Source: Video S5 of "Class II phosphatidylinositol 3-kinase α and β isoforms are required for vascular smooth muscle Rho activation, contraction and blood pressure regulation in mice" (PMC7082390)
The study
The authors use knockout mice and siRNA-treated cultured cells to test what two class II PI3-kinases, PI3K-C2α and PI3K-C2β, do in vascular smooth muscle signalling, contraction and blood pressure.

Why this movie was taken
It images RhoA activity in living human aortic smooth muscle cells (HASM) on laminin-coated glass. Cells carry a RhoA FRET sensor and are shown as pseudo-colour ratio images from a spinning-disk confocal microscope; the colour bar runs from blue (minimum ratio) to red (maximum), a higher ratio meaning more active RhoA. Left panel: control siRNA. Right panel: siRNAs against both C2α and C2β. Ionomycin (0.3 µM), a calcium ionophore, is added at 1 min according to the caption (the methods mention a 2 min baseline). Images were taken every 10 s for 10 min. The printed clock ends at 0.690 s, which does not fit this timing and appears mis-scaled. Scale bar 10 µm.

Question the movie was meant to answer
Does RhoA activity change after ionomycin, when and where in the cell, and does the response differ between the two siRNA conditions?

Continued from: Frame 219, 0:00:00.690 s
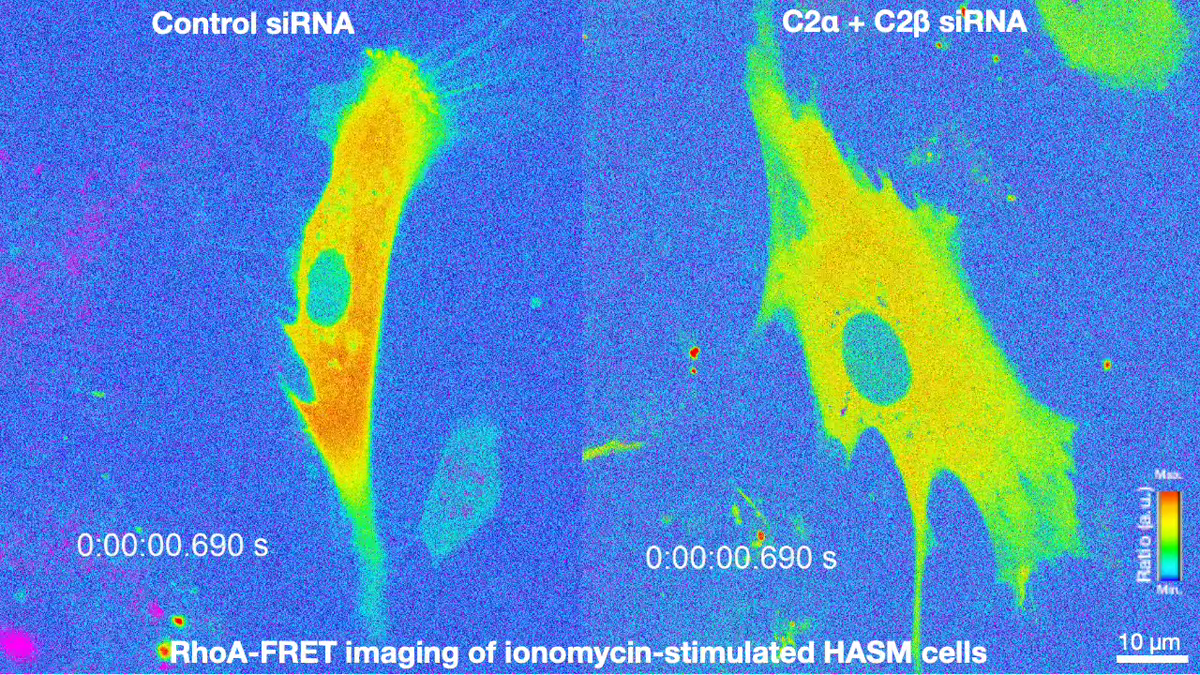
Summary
Vascular smooth muscle raises myosin tension in two ways: calcium activates myosin light-chain kinase, and RhoA, through Rho-kinase, restrains myosin phosphatase. The movie marks ionomycin at clock 0.120 s, about 120 s if each 0.010 s is one 10 s image. The control cell's RhoA ratio swings before and just after that mark, rises above every resting image from about 210 s, peaks near 270 s, holds to about 420 s and then eases. By the end the broad end is back near its first-image level; the body near the tail mainly recovers its starting level and eases slightly.

The control cell's broad end draws in by about 13 µm, leaving anchored fibres. It creeps at just under 1 µm per minute before ionomycin, speeds to about 3 µm per minute at 250–290 s as RhoA nears its peak, and falls back to its first pace. Its tail thins markedly. The knockdown cell largely keeps its shape. After an abrupt drop following the first image, its RhoA ratio climbs slowly and evenly, starting before ionomycin.

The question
The movie answers partly. In the control cell, RhoA activity rises roughly 80–150 s after the marked addition, mainly in the broad end and the body near the tail, and lasts minutes (compare 0.170, 0.270 and 0.440 s). The knockdown cell shows no comparable step. Its gradual rise ends about as large on the display scale as the control's peak gain over its resting average, but has a similar slope before and after ionomycin, so drift is the likelier reading and a slow response cannot be excluded.

This fits C2α and C2β helping calcium activate RhoA. The companion fluo-8 recordings show that double knockdown does not prevent a prompt calcium rise, within about 10–20 s, although those cells barely change shape while several control cells retract. However, there is one RhoA-imaged cell per condition, their baselines differ and the ratio drifts. The clearer difference is the burst of retraction, which only the control cell shows.

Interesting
1. The control cell retracts before ionomycin, so only the three- to fourfold acceleration can be tied to the stimulus. It lags the mark by about two minutes and comes with the RhoA rise, whereas calcium in the companion recordings rises within seconds. This suggests that RhoA adds the extra pull, but timing in one cell is not proof. In rat caudal artery, ionomycin activates RhoA through the calcium-dependent kinase Pyk2 (PMC11959149). Rho-kinase, light-chain kinase or Pyk2 inhibitors, with vehicle controls and longer baselines, would test this.

2. The control cell's tail and nucleus fall in ratio as its body rises (from 0.200 s), and the tail thins from about 4.6 to 1.7 µm. RhoA activity could be lost locally in the tail, or the thinning could let background dominate; weak nuclear signal could be affected in the same way. The endothelin-1 control cell in the companion movie also loses ratio at one end while its body rises. The fall is clear, but its meaning is uncertain. A RhoA-insensitive sensor and a volume marker would separate these.

3. Small low-ratio spots appear in the control cytoplasm between the nucleus and broad end from about 0.260–0.320 s, during the fast retraction, and persist. Puncta around the knockdown nucleus seem to become fewer, but this is not firm. Calcium and class II PI3-kinases may be altering vesicles, but a focus or thickness change is equally plausible; my confidence is low. Endosome and lysosome markers in z-stacks, with C2α or C2β rescue, would test it.

